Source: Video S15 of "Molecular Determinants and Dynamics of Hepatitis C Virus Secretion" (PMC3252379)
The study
The authors combine an RNAi analysis of host membrane-trafficking genes with live imaging of the hepatitis C virus (HCV) core protein in cultured human hepatoma cells (Huh-7.5), to study how the virus leaves the cell. Core carries a small tetracysteine tag (TC-core) that binds a biarsenical dye.

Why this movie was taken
Earlier imaging used cells electroporated with viral RNA; this one uses cells infected with TC-core virus. They were transfected with GFP-VAMP1 (VAMP1 is a v-SNARE on secretory vesicles) at 24 h after infection, then stained with ReAsH and imaged live at 72 h. Red: ReAsH-labelled TC-core. Green: GFP-VAMP1. Spinning disk confocal, 100x objective, alternating 200 ms red and green exposures every 2 s for several minutes. The paper notes that the biarsenical dye bleaches quickly. The file is one very small two-colour crop (38 x 50 pixels, 54 frames), with no printed clock or scale bar; playback speed and pixel size are not stated.

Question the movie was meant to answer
How do core and VAMP1 signals behave over time in an infected cell, and how do their positions relate to each other?

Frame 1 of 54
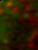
This patch of cytoplasm belongs to a hepatoma cell that has been making HCV for about three days. Core, the capsid protein, is known from other work to collect on lipid droplets and then package viral RNA at nearby ER membranes, where particles bud into the lumen and leave through the secretory pathway. VAMP1 is a v-SNARE: it sits in the vesicle membrane and pairs with SNAREs on the target membrane to drive fusion. If virus leaves in VAMP1 carriers, some core puncta should carry VAMP1 and the two should travel together; core on large droplets should lack it and move little, since such droplets were immotile in earlier imaging while small droplet-free core puncta travelled on microtubules (PMC3197604).

At the start, core is in a mixed state. One compact punctum carries strong signal from both TC-core and GFP-VAMP1. Another at the edge of the crop seems to, but VAMP1 there is no stronger than the haze around it. The first one's close neighbour is mostly core, as are several dimmer puncta elsewhere, while a few VAMP1 spots have little core and probably are vesicles with other cargo. Weaker VAMP1 haze between them may be out-of-focus or unresolved membrane. Overlap in one frame cannot separate shared carriage from chance proximity below the resolution limit, nor show that a core punctum is an assembled virion; shared movement would be the stronger test.

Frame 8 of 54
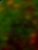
The core punctum that began almost without VAMP1 may gain it briefly, but no lasting recruitment is shown. VAMP1 at this site starts below its surroundings and reaches their level from about the third frame. It stands clearly above them only near the sixth and is back close to the local level by frame 8. Over the same seconds the VAMP1 haze across the patch brightens by about half, which alone would make a core punctum look double-labelled. A VAMP1 vesicle may have touched the core-bearing compartment or passed over it below the resolution limit. The neighbouring punctum differs: its VAMP1 stays above the haze throughout.

Near the opposite edge, two core puncta draw together and then sit side by side; the lower stays core-rich with little VAMP1. The bright VAMP1 spot across from them stays core-poor and nearly in place. Movements are short and wandering, more like tethered or confined compartments than a microtubule run. Several puncta shift the same way, so drift could explain part of the shared movement.

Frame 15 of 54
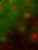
The two core-rich puncta near the edge of the crop close up and become one compact spot by frame 10, which persists. Its peak is about a third brighter than either punctum was, but the total core signal there stays about the same, so the two loads seem to have come together without new core being added. Core-bearing compartments may have clustered or fused, or lipid droplets coalesced; stacking below the resolution limit would look alike. VAMP1 at the spot never rises above its surroundings, so nothing shows that VAMP1 drives this.

A new elongated core structure, about twice as long as the round puncta, appears beside the merged spot in frame 12 with at most weak VAMP1. Two seconds later it lies about one punctum width farther from the spot and then rests through frame 15, now dimmer but with VAMP1 over it. It could be a tubular carrier or a row of adjoining vesicles that arrived or came into focus; departure from the merged spot is possible but was not seen.

The former pair keeps about the same spacing while edging the same way, one member reaching the crop's edge. The other has no VAMP1 above the haze by frames 12 and 13, so VAMP1 was not stably recruited to it.

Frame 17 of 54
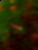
The elongated core structure becomes mobile. In frame 16 it is back beside the bright core-rich punctum, and two seconds later it has jumped about two and a half punctum widths toward the VAMP1-rich side of the patch. There core forms a streak and VAMP1 a compact spot at its trailing end. This could be a tubular carrier with VAMP1 at one end, or a core compartment towing a VAMP1 vesicle. A single double-labelled carrier moving fast, probably along a microtubule, would also smear core and leave VAMP1 behind if VAMP1 was exposed first. Offset alone therefore cannot exclude shared carriage.

The second member of the former pair does not join the streak. It stays where it was and is brighter in core in frame 17, with no VAMP1 above its surroundings, so the brief VAMP1 signals beside it earlier look more like passing neighbours than a shared compartment.

The merged core-rich spot dims by about half in the same step. Because the other punctum sharpens while the spot dims, and the VAMP1 haze drops too, a focus change is more likely than core release.

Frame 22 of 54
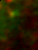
Core and VAMP1 now move as a linked unit, the strongest evidence so far that they share a carrier or two attached compartments. The elongated core structure continues about one punctum width the same way, doubles back by about two, then jumps nearly three and turns by frame 20 before slowing. Both signals follow each reversal, while a core-poor VAMP1 spot stays nearly in place through frame 21, so drift cannot explain it. A motor-driven, bidirectional run along microtubules is likely; droplet-free core puncta do travel on microtubules in other work (PMC3197604).

VAMP1 lags core on the jumps and closes up as the carrier slows, as expected if VAMP1 is exposed slightly earlier or is towed. The small sideways offset left at rest also appears between core and VAMP1 in another carrier filmed for this study (Video S10), so it is probably channel misregistration. Core stays elongated at rest, while VAMP1 is compact over its brighter end, which does suggest a tubule or a row of compartments. An extra VAMP1 signal lies alongside in frame 22, perhaps an arriving or separating vesicle.

A compact core punctum with little VAMP1 also moves to the crop's edge by frame 19, so mobility does not require detectable VAMP1.

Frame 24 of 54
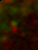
The double-labelled carrier pauses, then makes another rapid run, and core and VAMP1 arrive together again. This strengthens the case for one carrier or two firmly attached compartments. In frame 23 the carrier is still almost where it rested, with core elongated and VAMP1 near its brighter end. By frame 24 it has moved about one and a half of its own lengths, away from the VAMP1-rich side, while core at the crop's edge stays nearly in place, so drift is not the cause. A stop followed by a run suits motor-driven microtubule transport.

Core now lies ahead in the direction of travel and VAMP1 clearly behind. VAMP1 also trailed on the earlier jump the other way, so the order follows travel and the carrier need not have turned over. One carrier whose VAMP1 is imaged slightly before its core would behave like this; a VAMP1 vesicle towed behind core would too.

The extra VAMP1 signal is gone by frame 23 with no resolved companion on the run, so nothing shows that it fused.

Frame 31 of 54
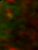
The double-labelled carrier reverses and largely retraces its path, with core and VAMP1 together throughout. After creeping forward in frame 25, it makes a fast run to the crop's edge by frame 26, pauses, then heads back by frame 29 and slows through frame 31. The core puncta at the opposite edge barely move, so drift is excluded. A pause and reversal along one route probably reflects opposing motors, such as kinesin and dynein, on a microtubule. Neither is labelled here, but vesicles carrying both motor types run, pause and reverse in this way in reconstituted transport (PMC10662051).

In frame 26 VAMP1 shows no lead, only the small sideways offset it also has at rest, so the carrier had probably stopped before that exposure. On the return VAMP1 trails core, most in frame 29, and the gap shrinks as the carrier slows. The order again follows the direction and speed of travel, which favours one carrier seen in successive exposures, or a towed partner, over a structure that pivots. Core remains elongated along the route even during the pause.

A core spot without clear VAMP1 appears at the edge the carrier has left. It could be cargo left behind or another punctum entering view.

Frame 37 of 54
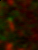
The double-labelled carrier makes another round trip, and core and VAMP1 stay together through it. After little movement to frame 32, it runs toward the core-rich punctum at the crop's edge, rests beside it in frames 34–36, then leaves quickly by frame 37, back the way it came. Repeated reversals along a similar path still suggest opposing motors on a microtubule.

Core lies ahead of VAMP1 on the approach in frame 33 and again on the departure in frame 37, in opposite directions, while the signals largely overlap during the rest. The gap in frame 37, on the longest step so far, is the widest yet. One carrier imaged for VAMP1 slightly before core would look like this, and part of the core streak in frame 37 may be motion during exposure. A VAMP1 compartment towed behind core is the alternative.

The neighbouring punctum stays core-rich with little VAMP1 after the carrier leaves. The contact therefore produced no visible fusion or lasting VAMP1 transfer.

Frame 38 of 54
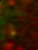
The double-labelled carrier slows at the end of its run away from the crop's edge, and core and VAMP1 come back together. In frame 37 VAMP1 lagged behind the core streak; two seconds later VAMP1 has covered roughly twice the distance core has, and the two overlap in a compact spot. Separation during fast travel and overlap on slowing is what one carrier imaged in successive exposures would show, so exposure offset gains further support. A tethered VAMP1 compartment catching up with core would look similar. The small sideways offset that remains is no guide between them, because it matches the one seen at earlier rests and is probably channel misregistration.

A dim core tail extends back along the route, as it did when the carrier rested before, which favours a tubular extension or adjoining core compartment over motion smear; it is too faint to call cargo left behind. The core background rises across the whole crop in this frame, so small brightness gains here say nothing about core. The core puncta at both ends of the crop shift little and carry no clear VAMP1, so the carrier's movement remains selective, probably motor-driven.

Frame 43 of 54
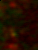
The double-labelled carrier has stopped and stays parked for about ten seconds, with core and VAMP1 still together. Its small displacement in frame 43 is shared by the core puncta near both crop edges, so that step is probably drift or cell movement rather than transport. The carrier may be tethered, or its motors may be disengaged or balanced; no fusion is visible.

VAMP1 keeps a small, constant offset to one side of core. Exposure order cannot cause that without travel, but fixed channel misregistration can: an unrelated core–VAMP1 carrier at rest in the study's Video S10 has nearly the same offset in the same direction. It is therefore no evidence for a polarised compartment.

The shape of core is better evidence. Core stays about twice as long as wide along the carrier's route, while VAMP1 is compact near the brighter end and the other core puncta are round. With no travel to smear it, this fits a tubular extension or an adjoining core compartment without much VAMP1. Both signals dim in frame 43, as do the neighbouring core puncta, which suggests ReAsH bleaching or defocus rather than core release.

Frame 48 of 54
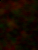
The carrier drops out of view, and this is most likely a focus loss rather than secretion. Its compact core and VAMP1 signals fade together within two seconds, leaving only a faint mixed blur near the parked position in frame 44. The core-rich puncta at both ends of the crop dim and broaden at the same step. Fusion of one carrier would not affect its distant neighbours, and ReAsH bleaching alone should be more gradual and spare GFP-VAMP1. A slight axial shift of the cell or focal plane explains the loss best, with bleaching adding to core's decline over later frames. The carrier may also have moved away, which can no longer be tested.

By frame 48 a weak patch with both signals lies farther into the cytoplasm, near where a fainter one showed in frame 46. It could be the same carrier refocused or another compartment; the gap in tracking and the low signal leave its identity open. From here, faint overlap is poor evidence for shared carriage; the earlier joint runs carry that case.

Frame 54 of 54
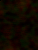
No carrier can be followed any longer, so these last seconds add little about virus transport. The weak double-labelled patch from frame 48 has lost its VAMP1 by frame 49, and its identity stays open. In frame 50 a compact VAMP1 spot appears beside a core patch near one edge; both stand well above the noise, then are gone two seconds later. This is probably a real structure that crossed the focal plane. VAMP1 lies to the side of core as it does on a moving carrier, so it may be the same carrier, briefly refocused, but one frame cannot establish that.

The core-rich punctum at the far edge is still recognisable in frames 49–50, with little VAMP1, then fades into a diffuse patch by frame 54. ReAsH bleaching on top of lost focus probably explains this, with no sign of core release.

The earlier repeated runs, reversals and rests still support core travelling with VAMP1 in one carrier or attached compartments, alongside core puncta lacking clear VAMP1. Whether that carrier held assembled virions, or ever fused with the plasma membrane, is not shown.

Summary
HCV core accumulates on lipid droplets and at ER assembly sites, and enveloped particles then leave through the secretory pathway, as known from other work. VAMP1 is a vesicle SNARE that could mark some of the carriers. Times assume 2 s per frame.

In this infected cell, core was mixed from the start: some puncta carried VAMP1, others had little. Over the first 20 s most moved in short, wandering steps, and two core-rich puncta became one brighter spot by about 18 s with no gain in total core, by clustering, fusion or overlap. At 22 s an elongated core structure appeared beside that spot; it soon showed VAMP1 and from about 30 s made rapid runs. It reversed, paused and ran again, with a fast trip to the crop's edge at 50 s, a return by 60 s, and another round trip from 64 to 74 s. Opposing motors on a microtubule probably drove this. The carrier then parked until about 84 s and vanished at 86 s, as distant puncta and the VAMP1 haze faded too, so focus loss is likelier than secretion. Bleaching and defocus left nothing trackable by 106 s.

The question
The movie answers this partly. Some core travels with VAMP1: both signals followed the same runs, reversals and rests in frames 17–43, most clearly in 18–26, 29–31 and 33–38, while other puncta stayed nearly in place. Chance overlap cannot readily explain that, although identity across the longest jumps is inferred. On fast runs VAMP1 trailed core whichever way the carrier went, and the two overlapped at rest apart from a small fixed offset. Sequential exposures of one carrier explain this most simply; a towed partner remains possible. The association is selective: core-rich puncta with little VAMP1 persist, as in frames 1, 31 and 38, and one that seemed to gain VAMP1 near frame 6 did not keep it. One carrier in one crop gives no frequency, and neither virion content nor secretion is shown. Frames 44–54 add little.

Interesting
1. The carrier shuttles between the VAMP1-rich side of the patch and the opposite side, rather than moving steadily one way. It may be searching for a docking site, or cycling between compartments; the cell edge is not in view, so neither direction can be called outward. I am fairly sure of the reversals, but not of the cause. Droplet-free core puncta move on microtubules and slow in nocodazole in other work (PMC3197604). Dynein or kinesin inhibition and a microtubule label in VAMP1-expressing cells would test it.

2. Core in the carrier is elongated, about twice as long as wide, even during the rest in frames 39–43, while VAMP1 stays compact near its brighter end. A tubule with VAMP1 in one part, or a second core compartment attached to a VAMP1 vesicle, could do this; confidence is moderate. The sideways offset of VAMP1 is weaker evidence, since another carrier in the study's Video S10 shows nearly the same one, pointing to misregistration. Simultaneous two-camera imaging with bead calibration, or correlative electron microscopy, would resolve it.

3. The carrier rested beside a core-rich punctum in frames 34–36 and left without visible VAMP1 transfer. This could be a failed or brief docking, cargo pickup, or chance proximity; confidence is low. Lipid-droplet, ER and envelope-protein (E2) markers, with many contacts scored, would show what the stationary punctum is and whether core is exchanged.

